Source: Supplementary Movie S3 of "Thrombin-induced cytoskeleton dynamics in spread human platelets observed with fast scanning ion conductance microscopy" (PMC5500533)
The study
The authors use SICM, a non-contact scanning probe method, to record the surface topography of living human platelets from healthy donors on a culture dish, and test how activation agonists and cytoskeleton inhibitors affect platelet shape after spreading.

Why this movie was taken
It gives high-speed close-ups of one spread, thrombin-stimulated platelet (0.5 U/mL, the paper's default dose). Panel a (left) is the platelet periphery; panel b (right) is the platelet body, recorded about 8 min later than a. There is no fluorescent marker: colour is height, dark for low and pale for high, 0 to 1 µm in a (dark blue is lowest) and 0 to 0.4 µm in b. In the paper's processing of b, the large-scale curvature of the body was removed to increase the contrast of small surface features. Small scans took about 4 s each (4 × 4 µm, 32 × 32 pixels). Printed clocks run from 0 to 4 min in a and 0 to 3 min in b. Scale bars 1 µm.

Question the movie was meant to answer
What, if anything, changes in the shape of the periphery and of the body surface of a spread, thrombin-stimulated platelet over a few minutes, and how do the two regions compare?

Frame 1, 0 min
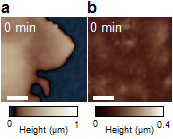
A human platelet has no nucleus; it is a cell fragment whose shape is set by a spectrin-actin membrane skeleton, a marginal microtubule band and a large pool of actin. From other work, thrombin cleaves PAR1 and PAR4, raising calcium and activating Rho-family GTPases. Actin then assembles into filopodia and Arp2/3-branched lamellipodia, myosin II contracts, granules are secreted and integrin αIIbβ3 anchors the cell. The movie asks whether this machinery keeps remodelling the edge and the body surface after spreading.

Here the platelet is already spread. Its periphery carries a broad lobe, probably a lamellipodium, that is thicker toward its tip than in the trough separating it from the taller body. That thickening could be a ruffle or a poorly attached, lifted margin. Beside it, across a narrow cleft, the cell holds out a thin, curved, finger-like extension about 1 µm long, with bare substrate enclosed between it and the body. It could be a new protrusion or a remnant left by retraction, which one frame cannot decide.

The body surface, recorded about 8 min later and flattened for contrast, shows only shallow bumps, a fraction of a micrometre wide. These may reflect underlying granules, membrane folds or cortical actin; height alone cannot identify them.

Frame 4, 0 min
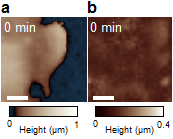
The platelet is remodelling its edge within seconds, pulling back part of the margin while filling in beside it. The lobe's tip retracts by roughly 0.4 µm and its flank farthest from the finger withdraws, exposing substrate, while the shoulder between them pushes out by about 0.3 µm, so the rounded lobe becomes square. As the tip draws in, its outer rim rises from about 0.4 to 0.5 µm, which favours a lifted, ruffling or backward-folding margin over a flat, adherent sheet. Probably branched actin is disassembling or flowing inward there with weak integrin anchorage, perhaps helped by myosin II; height alone cannot separate these.

On the opposite flank, a thin sheet advances into the cleft, narrowing and then closing it, so the lobe becomes continuous with the base of the finger. New Arp2/3-driven actin assembly could do this, although cytoplasm shifting sideways from the retracting lobe is possible too. The finger's tip barely moves, suggesting that it is anchored.

The body's outline of bumps is largely kept: a few central ones fade, while one lateral bump grows slightly taller and shifts about 0.15 µm inward, a change still small enough to need confirmation.

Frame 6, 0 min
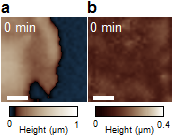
The platelet reverses its earlier local retraction: within about 9 s, the flank far from the finger re-advances over the substrate it had just exposed. Closer to the finger, a low sheet pushes outward by about 0.4 µm. The finger's tip stays put while its shaft is absorbed into this widening web, as expected if the tip is an adhesion point and Arp2/3-branched actin fills in beside it. Cytoplasm displaced from the lobe could contribute.

Meanwhile the lobe's crest keeps drawing in over both scans, by 0.3-0.4 µm. Its tall rim lowers from about 0.5 to 0.35 µm and now lies slightly behind a thinner margin, which fits a ruffle moving rearward and flattening, probably carried by actin flow, with or without myosin II pull. Protrusion and retraction thus coexist within micrometres, smoothing the outline and pointing to local control.

The body keeps its broad relief. The lateral bump called prominent earlier is lower and has moved a further 0.2 µm inward, while its neighbours stay put. A small membrane fold or an object shifting beneath the cortex could do this; there is no sign of reorganization comparable with the edge.

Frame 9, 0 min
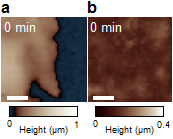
The platelet swings its finger-like extension outward and thickens it, so I would correct the earlier reading that its tip is an anchor: the tip shifts by about 0.5 µm over a few scans, from a fine point to a blunt, taller end. The cell covers substrate on the finger's outer side while uncovering some on the inner side. That pairing suggests a weakly attached protrusion being swept sideways, with new actin assembly at the outer margin probably widening it.

The lobe's tall ridge keeps moving inward and sinks into the surrounding sheet, supporting a ruffle carried rearward and flattening. Its former crest draws in by 0.2-0.3 µm, leaving a notch, while the flank beyond advances about 0.3 µm. The margin thus switches direction within a micrometre, as locally controlled actin turnover and adhesion would allow.

The body keeps its central bump and overall relief, but the small lateral bump continues inward by another 0.2-0.3 µm, now about half a micrometre from where it began. Near the opposite border a second low bump rises by about 0.06 µm. A steady creep of about 0.02 µm/s suggests a small mobile fold or something moving under the membrane, far slower and smaller than the edge's changes.

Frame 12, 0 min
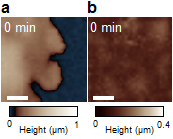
The platelet breaks its smooth margin into two thick lobes, advancing and retracting neighbouring patches within three scans (about 13 s). The notch left by the earlier retraction refills and becomes a lobe that pushes out by about 0.4 µm, while the margin on its far side withdraws by about 0.3 µm. The finger bends outward into a rounded club, then widens along its shaft while its end eases back slightly, fitting the earlier view of a weakly attached protrusion.

Between the lobes, the margin draws in by 0.3-0.4 µm, and their converging flanks then turn this bay into a narrow cleft. Both lobes stand taller than the sheet behind the cleft, suggesting partly lifted ruffles. Arp2/3-branched actin probably drives them, with myosin II pull or lost adhesion opening the cleft; cytoplasm squeezed sideways could also contribute. The body's margin also creeps into the pocket behind the finger.

The body surface keeps its broad relief. The creeping lateral bump stops advancing and sinks almost into the background, and the low bump near the opposite border fades too; fine central texture shifts, close to scan-to-scan flicker.

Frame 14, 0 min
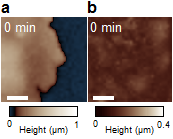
The platelet now undoes the two-lobed margin, fusing its protrusions into one continuous sheet within about 8 s if the scans are consecutive. The cleft fills within the first scan and does not reopen, so the deep indentation was short-lived. The club's outer face flattens and draws in by 0.2-0.3 µm, while the pocket behind it narrows and almost closes, absorbing the finger into the platelet's broad edge. Retraction beside filling suggests that membrane and cytoplasm are redistributed sideways, probably alongside new Arp2/3-branched actin in the gaps.

The other lobe keeps its reach, but its peak travels about 0.6 µm along the edge toward the former cleft, mostly in the second scan, as the margin behind it draws in slightly. This resembles the lateral protrusion waves known from other spreading cells, although a weakly attached ruffle swinging sideways would look similar. A raised rim still backs the margin, with a lower trough behind it.

The body keeps its broad relief; its fine bumps fade and reappear without lasting change.

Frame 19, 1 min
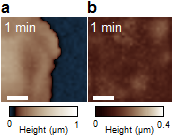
The platelet sends protrusions along its edge one after another, so a travelling wave now looks more likely than the single swinging ruffle considered earlier. The first lobe keeps moving toward the former finger, broadens and flattens, while the pocket there fills and the local margin advances about 0.5 µm. Behind it, a second, taller, rounded bulge appears at the far side of the margin and follows the same direction. It moves about 0.4 µm per scan (roughly 0.1 µm/s), losing height from about 0.44 to 0.3 µm and widening. Behind this bulge the edge draws in by up to 0.6 µm.

Protrusion in front and retraction behind suggest Arp2/3-driven actin assembly spreading to neighbouring cortex, followed by disassembly, myosin II pull or adhesion loss. Other spreading cells also pass lateral waves around their circumference, and in models branching filaments spread the activity to their neighbours [PMC3914813]. A bleb-like bulge pushed sideways by cytoplasm could look similar; actin was not imaged.

The body keeps its main bumps, with a broad, low one standing about 0.03 µm higher than at the start; there is no matching wave.

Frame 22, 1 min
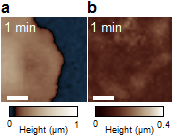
The platelet carries its second bulge farther along the edge, toward the former finger, and spreads it into a broad, low front. Within one scan the bulge's forward flank moves about 0.5 µm and covers the margin there. It then slows, and by the last scan the step ahead of it fills, leaving that margin up to 0.3 µm farther out. The outermost point shifts only about 0.4 µm over roughly 13 s, slower than before, so this wave is broadening as it travels.

Just behind it, the edge withdraws about 0.2 µm and thins, and at the far end of the margin it withdraws by up to 0.6 µm, leaving a low shoulder. The bulge loses height while the trough behind it becomes shallower, suggesting that cytoplasm is redistributed as well as new Arp2/3-branched actin extending the front. Disassembly, adhesion loss or myosin II pull may draw in the rear; topography cannot separate them.

The body keeps its broad relief: its central bump fades modestly and fine texture flickers, with no travelling wave.

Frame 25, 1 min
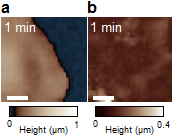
The platelet renews the wave along its edge, so the slowing and broadening noted before was not its end. Its outermost point travels about 1 µm toward the former finger, little in the first scan and mostly in the second. Ahead of it, the margin gains up to 0.5 µm. The front first builds a thicker rim, then carries this onward, with the trough behind it shifting the same way. Behind it, the shoulder draws in by up to 0.4 µm, leaving a straight, sloping edge. Actin assembly handed along the cortex, followed by disassembly or myosin II pull, fits this well; sideways cytoplasmic flow probably contributes to the thickening.

The body now shows its first large event: a tall protrusion enters at one corner, rises nearly to the top of the height scale, and slides about 0.3-0.4 µm along the border in the last scan. Surrounding bumps stay put, so whole-cell drift is unlikely. It may be a dorsal ruffle or folded margin, less likely a moving granule. The recordings are minutes apart, so the two waves cannot be linked.

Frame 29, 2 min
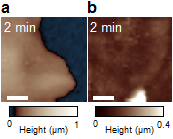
The platelet launches another bulge behind the travelling front, so its edge keeps producing protrusions in succession. The leading bulge barely moves sideways now; instead it pushes out by about 0.3 µm, mostly in the first two scans, while the margin just ahead of it draws in by 0.3-0.4 µm. A small shoulder emerges behind it, then broadens and merges toward its flank, as the margin behind that withdraws by about 0.4 µm into a concave bay. The edge beyond the bay advances by about 0.4 µm, possibly preparing the next cycle. The trough fills and a thick ridge links bulge to body, so cytoplasm probably flows in alongside Arp2/3-branched actin.

In the body recording, the tall protrusion does not simply vanish: it slides along the border of the view at about 0.4 µm per scan (roughly 0.1 µm/s), sinking to a low, stretched rise before swelling abruptly beyond the 0.4 µm scale about 1.7 µm from where the interval began. Such an unbroken path favours one mobile ruffle or folded margin over a granule or a second protrusion, although most of it lay outside the view in the middle scans. The neighbouring membrane keeps its shallow relief.

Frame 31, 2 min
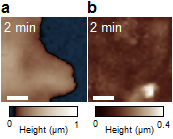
The platelet widens its leading bulge into a blunt front, as the shoulder behind the tip advances about 0.3 µm while the tip holds its place. The margin ahead of the bulge keeps drawing in, by another 0.3 µm or so. Behind the shoulder, the flank withdraws about 0.2 µm and the deepest part of the bay shifts roughly 0.5 µm toward the bulge. The rear of the wave is thus catching up with a stalled tip, probably through new branched-actin assembly at the shoulder and disassembly or myosin II pull behind it. The thick ridge persists, so cytoplasm may still support the bulge.

On the body, the tall protrusion first drops and stretches into a slanting ridge, its tip moving inward and sideways. Height then gathers at that tip into a compact mound about 0.5 µm wide, near 0.4 µm, trailing a sinking tail. Such rapid reshaping supports a dorsal ruffle or finger-like fold over a rigid granule, though a bleb remains possible. The surrounding membrane mostly flickers, with no comparable remodelling.

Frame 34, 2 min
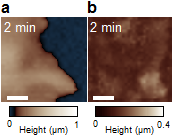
The platelet restarts its edge wave: the stalled front moves on while its rear withdraws and a new bulge forms behind. The blunt bulge sharpens as its shoulder draws back by up to 0.7 µm, while the tip shifts about 0.2 µm toward the former finger and the margin ahead regains about 0.3 µm. So the shoulder's earlier advance did not carry the rear forward. Across the bay, whose deepest point stays put, a rounded bulge grows steadily over the three scans and pushes out by 0.3-0.4 µm, probably through new branched-actin assembly. The thick ridge tilts and the sheet on its forward side thins, suggesting that cytoplasm or actin is shifting within the bulge.

On the body, the compact mound sinks to roughly half its height above the surrounding membrane and spreads to about 1 µm wide, its main mass moving inward and leaving a small knob nearer the border. A collapsing dorsal ruffle or fold fits; a deflating bleb is possible, and a rigid granule less likely still. Changes faster than a 4 s scan may distort its outline. The remaining surface mostly keeps its shallow relief.

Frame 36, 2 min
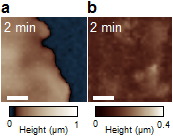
The platelet sends its new bulge after the leading one in the same direction, repeating the edge wave. The new bulge moves about 0.4 µm toward the former finger, mostly in the second scan, while the margin behind it withdraws by about 0.5 µm. The bay's far flank advances about 0.3 µm, narrowing the bay into a notch whose deepest point shifts the same way.

Ahead, the leading bulge stops being a point: its tip and rear flank draw in about 0.3 µm, while the margin in front gains about 0.8 µm in one scan, then gives back about 0.2 µm. The thick ridge, formerly pointing outward, now bends along the margin. Sideways swinging of a weakly attached ruffle, or cytoplasmic flow, may therefore add to branched-actin assembly.

On the body, the collapsing mound breaks up: an inner bump that fades, a narrow peak that separates from it, moves about 0.5 µm farther from the border where the fold entered and regains height, and the small knob, which sinks. This favours a dorsal ruffle or fold being reshaped over a simply deflating bleb. The remaining surface mostly flickers.

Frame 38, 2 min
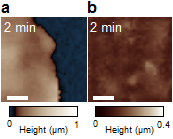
The platelet fills the notch between its two bulges and carries the second bulge along the edge, while the bulge ahead is drawn back in. The notch margin gains about 0.4 µm in the first scan, leaving an almost straight edge. The trailing bulge then stands out again, its crest about 0.6 µm nearer the former finger, as the margin behind withdraws by 0.2-0.3 µm in each scan. Ahead of it, a shallower indentation opens. The leading front loses about 0.5 µm in two steps while its rim grows from about 0.4 to 0.5 µm tall. That height gain during retraction suggests a lifting or folding ruffle with cytoplasm piling up, probably after adhesion loss or under cortical tension, whereas branched actin rebuilds the margin at the notch. The ragged rim in the last scan may mean a flexible margin moving during scanning.

On the body, the inner bump moves about 0.4 µm inward and sharpens, so its earlier fading was not its end. The outer peak broadens and dims slightly, and the gap widens to about 1 µm. The divided fold is spreading apart, though two independent dorsal protrusions are possible.

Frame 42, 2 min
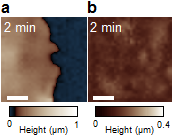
The platelet stops simply passing bulges along its edge and reshapes the two in place. The trailing bulge first broadens into a blunt lobe as its rear flank fills. It then loses height and narrows to a point overhanging the notch, its tip about 0.3 µm nearer the former finger. The notch's deepest part stays put, so protrusion on both sides deepens it.

The advance on the rear flank spreads backward, away from the former finger, reaching the next stretch of edge in each scan at about 0.06 µm/s and pushing it out by about 0.5 µm. Renewed branched-actin assembly can therefore spread in either direction; the margin nearer the tip draws back in once it has passed. Beyond the notch, a lower front pushes out about 0.2 µm. The tall rim nearest the former finger retreats 0.3-0.4 µm and narrows but stays about 0.5 µm high, as a lifted or folding ruffle would.

On the body, the inner bump smears out and disappears first; the outer peak moves about 0.5 µm, then fades toward the surrounding relief. The dorsal folds are probably being reabsorbed, though this does not settle whether they were one structure. A new small bump, about 0.06 µm high, appears at the lateral border. The body's large event was thus transient, while the edge keeps remodelling.

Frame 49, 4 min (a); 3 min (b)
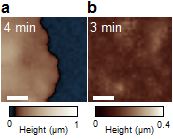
The platelet resumes passing a bulge along its edge, so the in-place reshaping noted before was only a pause. Its overhanging tip and notch merge into the front ahead within two scans, leaving a smooth slope. That front then sharpens and travels about 0.5 µm toward the former finger. The tall rim connects with it as the margin ahead draws in by about 0.3 µm. The pointed, thick bulge then collapses over two scans: its tip site withdraws roughly 0.5 µm and the tall rim sinks from about 0.5 to 0.3 µm, while the margin ahead partly refills, leaving a lower, rounded front. A folding ruffle fits, its cytoplasm spreading back into the sheet as branched actin probably rebuilds the margin; lost adhesion or contraction could trigger the collapse. The periphery shown under the 4 min clock repeats the previous image exactly, so it cannot tell whether the front has settled.

On the body, the last trace of the outer peak blurs into the end of a low, slanting ridge that sharpens and blurs. The small bump at the lateral border creeps about 0.3 µm inward and then sinks away, and another small bump rises in the last scan, too briefly to interpret. Over these minutes the edge thus remodels repeatedly, whereas the body largely keeps its central relief apart from one large dorsal event and a few slow, small bumps near its borders.

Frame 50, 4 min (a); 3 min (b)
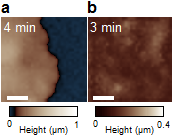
The platelet's body stays close to its resting relief, with no new large fold following the one it reabsorbed. The small bump that had just risen persists into this scan at about the same height, shifting by only about 0.1 µm, roughly one sampling point. It is therefore probably a real, local elevation rather than a single-scan flicker. A granule beneath the membrane, a small fold or a patch of cortical actin could each raise it; height alone cannot choose. The low ridge near the border becomes more diffuse and a faint central patch rises, both close to scan-to-scan variation.

The edge image is again identical down to its noise, so the periphery recording has ended on a held frame. It says nothing about whether the edge has stopped.

Within these recordings, the edge thus remodels repeatedly, probably through local actin turnover, while the body surface returns to a largely stable relief after one large transient dorsal event.

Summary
A spread platelet holds its shape through a balance between actin assembly, contraction and integrin adhesion, with its membrane skeleton supporting the surface. In this thrombin-stimulated platelet, the edge did not settle. Within the 0 min clock, a broad lobe drew in, the cleft beside a finger-like extension filled, and the margin split into two thick lobes. These fused, absorbed the finger, and one of them began moving along the edge toward its former site. From 1 min, further bulges travelled the same way, advancing in front while the margin behind withdrew. A new bulge followed soon after 2 min. After a pause in which one advance spread backward, the front moved on, then collapsed to a low, rounded margin under the 3 min clock. The periphery shown at 4 min repeats that last image. Locally switched branched-actin assembly probably drives this, but actin was not imaged.

The body, recorded about 8 min later, kept its shallow relief. One tall fold-like protrusion entered at about 1 min, slid along the border, moved inward, broke up and disappeared by 3 min. A few small bumps also crept inward near the borders.

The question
The movie answers the descriptive question clearly for this platelet: the periphery remodels continually, whereas the body surface is mostly stable. Stretches of margin move by 0.5 µm or more within a few scans, yet the cell area in view stays between about 9.4 and 10.5 µm², so protrusion and retraction nearly balance and the edge makes no lasting advance. The body's central bumps persist, while relief near one border is rearranged around the tall protrusion.

The comparison is only partly answered. The regions were recorded at different times and on different height scales, and flattening hides broad height changes in the body. This movie alone cannot attribute the motion to thrombin or actin. The study's companion recordings help, with one platelet each: an unstimulated spread platelet's edge moved about a quarter as much per scan, cytochalasin D cut edge motion to about a third, and blebbistatin or a ROCK inhibitor left most of it. Actin assembly therefore looks necessary, while myosin II contraction looks dispensable for the motion as a whole.

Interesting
1. Successive bulges travel mostly the same way along the edge, at about 0.07-0.1 µm/s, with one advance spreading backward. This could be a self-propagating actin wave like those that circle other spreading cells [PMC3914813], though swinging ruffles or cytoplasmic flow remain possible. I am fairly sure of the direction here, but unsure of the mechanism. Whole-perimeter imaging with an actin probe and Arp2/3 inhibition would test it.

2. The margin is usually taller (about 0.3-0.4 µm) than the trough behind it (about 0.2 µm), and the tallest rims, about 0.5 µm, occur where the edge is drawing back. Height gained during retraction suggests a lifted or folding ruffle with weak adhesion rather than a flat lamellipodium. I am confident of the height, but not of the lifting. SICM combined with interference reflection or TIRF microscopy would show the gap, and αIIbβ3 blockade would test adhesion.

3. The body's tall protrusion travels at about 0.1 µm/s, much like the edge bulges, then breaks up and flattens within about a minute and a half. A mobile dorsal ruffle or a folded-back edge wave is my tentative reading; a bleb is possible, while a rigid granule is unlikely. Faster SICM with membrane, actin and granule labels, recording edge and body together, could distinguish them.

